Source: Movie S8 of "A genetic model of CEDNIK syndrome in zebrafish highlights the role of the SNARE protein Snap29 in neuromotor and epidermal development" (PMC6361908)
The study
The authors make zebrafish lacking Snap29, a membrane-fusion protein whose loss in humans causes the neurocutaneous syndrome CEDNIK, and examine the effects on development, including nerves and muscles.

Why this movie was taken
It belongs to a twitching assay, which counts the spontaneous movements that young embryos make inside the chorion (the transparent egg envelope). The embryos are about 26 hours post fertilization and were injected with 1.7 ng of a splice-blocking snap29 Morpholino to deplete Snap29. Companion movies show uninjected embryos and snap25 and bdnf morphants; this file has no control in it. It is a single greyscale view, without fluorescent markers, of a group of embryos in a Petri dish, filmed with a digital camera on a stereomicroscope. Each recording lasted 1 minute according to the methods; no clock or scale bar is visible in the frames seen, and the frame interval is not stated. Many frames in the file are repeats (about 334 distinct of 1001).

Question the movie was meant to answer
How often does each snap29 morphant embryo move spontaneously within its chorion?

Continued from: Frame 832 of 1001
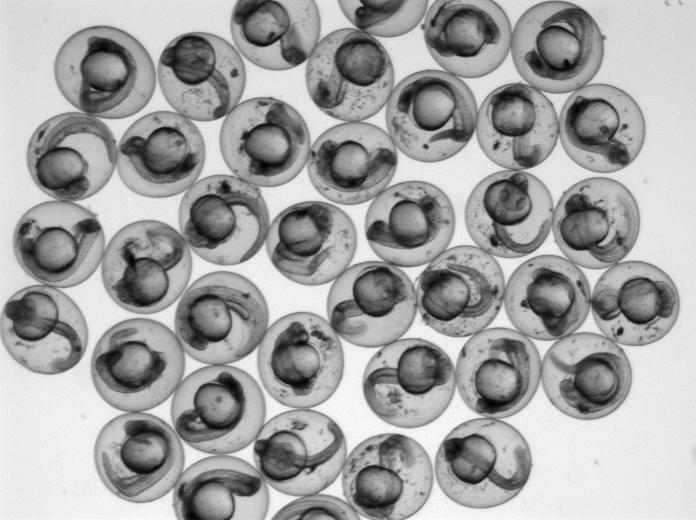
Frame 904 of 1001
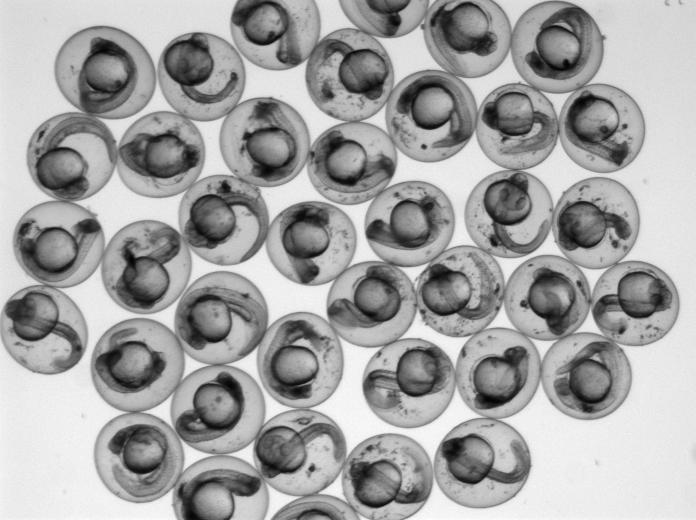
The morphants' motor circuits keep firing, and the close of this interval is especially busy: embryos scattered from the top of the group to the bottom coil or sweep their tails after long rests. Several at the left edge hold still, which again favours overlapping independent bursts over a dish-wide jolt.

Right of the middle, one embryo rests, folds its tail tightly under the yolk, and has reopened almost to its resting arc by the next view, as expected from brief contraction and relaxation. Its touching left-hand neighbour rolls only as it reopens, so contact could have contributed here.

Low in the group, another embryo loops its tail tightly, then widens it over successive views, showing the slower recovery. The embryo left of the middle that ended the last interval folded opens early and stays open, supporting the mid-coil guess. The lowest right-hand embryo rolls, pauses, then swings back to its starting hook, so Snap29-depleted embryos can be active yet look unchanged from start to end.

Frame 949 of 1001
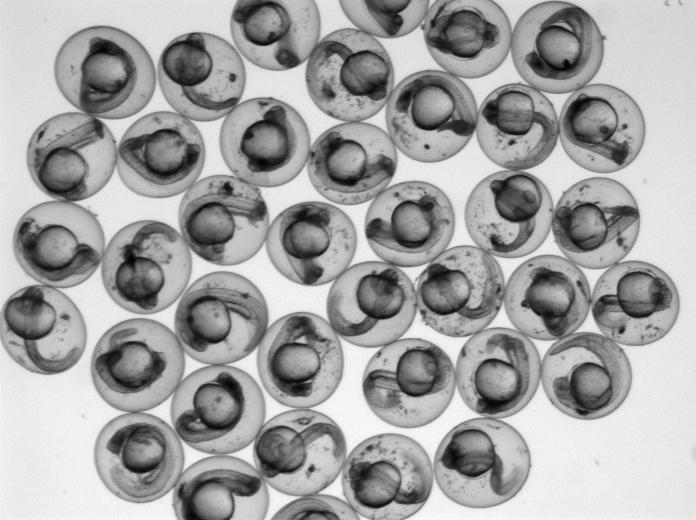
The morphants' motor circuits keep firing, and embryos at the left edge that held still before now leave their rests one after another. The lowest rolls and then holds a wide U; the uppermost folds its tail over the yolk, keeps it bent for another view, and opens it only partly. The one between them then swings its tail through successive S-bends, first over the yolk and back, before tucking it into a lower hook on the side where it began. Contact could have relayed this, but the touching middle and lowest embryos are not consecutive in the sequence, so staggered pacemakers remain plausible. Their earlier stillness was a pause, not paralysis.

Just to their right, another embryo folds tightly, then reopens over two views close to its starting arc and rests, consistent with contraction, relaxation and elastic recoil. Its upper neighbour instead keeps its new bend, perhaps lodged against the chorion.

The lowest right-hand embryo rests, coils and reopens, then bends again at the end. Snap29-depleted circuits still restart after pauses, late in the recording.

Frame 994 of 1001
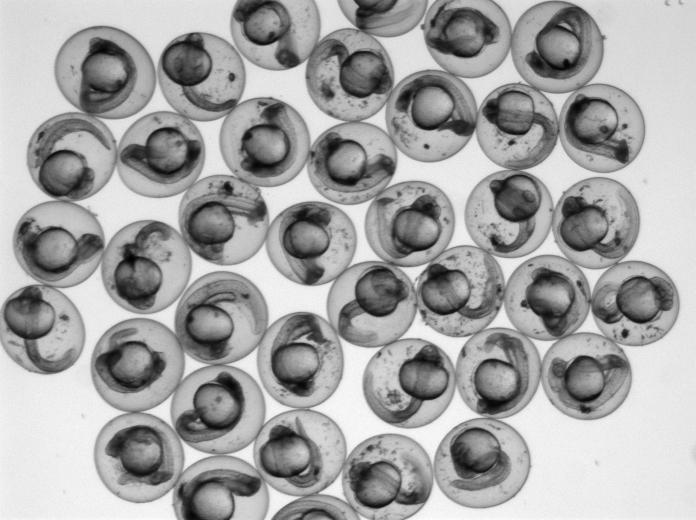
The morphants' motor circuits are still firing at the end of the recording, with contraction again faster than recovery. Left of centre, one embryo folds its tail tightly beside the yolk by the first view, then reopens over the next few into a wide arc that it holds, probably by muscle relaxation and elastic recoil. Its lower-right neighbour folds one view later and returns almost to its starting pose; contact could have relayed this, but staggered pacemakers fit too.

Further right, an embryo rests, then swings its tail round and spreads it along the chorion. The embryo above hooks its tail in the following view and is only partly reopened at the end. The lowest right-hand embryo holds its hook, then coils beneath its yolk, while the upper left-edge embryo starts again after a pause.

Many others stay still. Snap29-depleted embryos therefore keep twitching without obvious run-down, but only per-embryo counts compared with controls could show an altered rate.

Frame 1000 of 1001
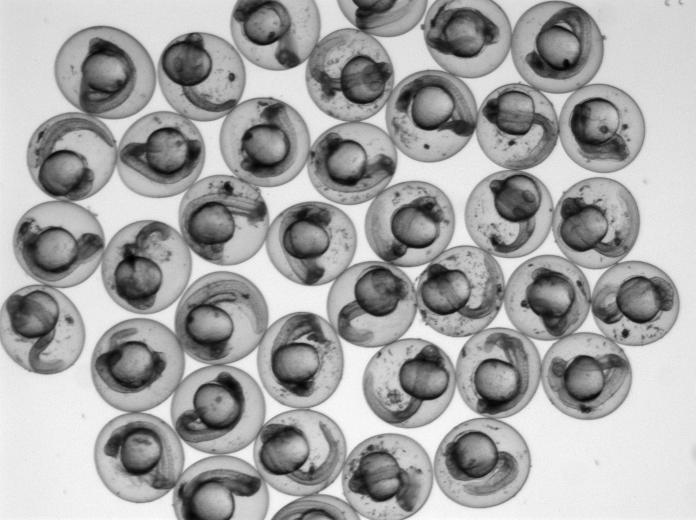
The morphants' motor circuits keep firing to the end, though this closing interval is short. Low in the group, two separated embryos finish coils already under way. One opens its tail from beside the yolk into a wide arc within two views, and the lowest right-hand embryo releases its tail from beneath the yolk into a looser hook, as muscle relaxation and elastic recoil would predict. Near the top, another is still mid-coil, turning its head and tail.

New movement then appears in widely spaced embryos: the lowest at the left edge bends its tail from a U toward an S, one at the right of the upper group draws its tail below the yolk, and one at the bottom of the group begins to roll. Most embryos between them stay still, so independent pacemakers remain likelier than a shared jolt.

Snap29-depleted embryos thus both start and recover from twitches in the last views. One at lower left has shown no movement at all since the first frame, a lone exception among those fully in view. Residual Snap29, Snap25 or a limited role for Snap29 could explain the activity of the rest; without controls in this file, their rate cannot be called normal.

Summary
By about 26 hours, each embryo's spinal cord can coil the body without sensory input. From other work, pacemaker-like interneurons excite motor neurons largely through gap junctions, glutamate input adds double coils (PMC4179717), and acetylcholine release then drives muscle. Only the movements are visible here.

Nearly forty Snap29-depleted embryos twitched from the first interval (frames 1–61) to the last (994–1000). No clock is shown, so frame numbers stand in for time. Of 37 embryos that could be scored, 20 moved by frame 61 and 24 between 61 and 112. Activity was staggered: onsets were no more clustered than chance, and an embryo was no likelier to move just after a touching neighbour did. Separate pacemakers therefore explain the pattern better than a shared jolt or touch, although a single touch response cannot be excluded.

Typical coils folded the tail within a few frames and faded over about twenty, probably through muscle relaxation and elastic recoil. Some embryos coiled twice in succession (661–700, 778–832). The lowest right-hand embryo alternated bouts with rests, notably resting through 544–598 and active again by 661. The group showed no run-down: 172 movements began in the first half and 168 in the second.

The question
Yes, as a rate per recording. Scored from motion inside each chorion, the morphants made about nine movement episodes each (mean 9.2, median 9, range 0–15, 37 embryos), or about nine a minute if the file spans the stated minute. Closely spaced bends merge into one episode, so this is not a count of single contractions. One lower-left embryo never moved and one cut off at the edge moved once; all others moved at least three times, so stillness within an interval was nearly always a pause.

This file has no control, but the companion movies, scored the same way, do. The uninjected dish filmed at this magnification averaged 4.4 episodes (36 embryos) and the snap25 morphants 6.2 (35 embryos). A second pair at lower magnification gave 7.6 uninjected against 11.8 for snap29 morphants, with roughly six to seven after GFP-snap29 mRNA was added. Snap29 depletion thus seems to raise twitching rather than block it. Each condition is one dish, however, and the two uninjected dishes differ nearly twofold (and in magnification), so independent dishes are needed.

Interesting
1. More twitching after loss of a fusion protein is unexpected if Snap29 mainly drives release. It would fit a brake on release: cultured neurons depleted of Snap29 transmit more efficiently (PMC6551745). A small developmental delay could also raise coiling, which declines with age. The direction is moderately certain, the cause unknown. Motor-neuron or muscle recordings in stage-matched mutants and siblings would separate these.

2. Several embryos are close to regular: one right-hand embryo left of the lower group's centre of activity is not needed to see it, since the steadiest start a new coil about every 65 to 100 frames with only 11–17% variation, while the lowest right-hand embryo moves in irregular bouts. Steady embryos suggest one dominant pacemaker; bouts suggest added double coils, as in frames 741–757. I am confident of the timing, less so of which side contracts, because bodies roll. Calcium imaging of left and right motor neurons in dechorionated embryos would test this.

3. Tails reopen more slowly than they fold (427, 502). Uninjected embryos show the same rapid start and slow fade, so this probably reflects drag, chorion and elastic recoil rather than Snap29 loss. An apparently slow recovery can also hide repeated bursts (598–661). High-speed filming with and without chorions would help.

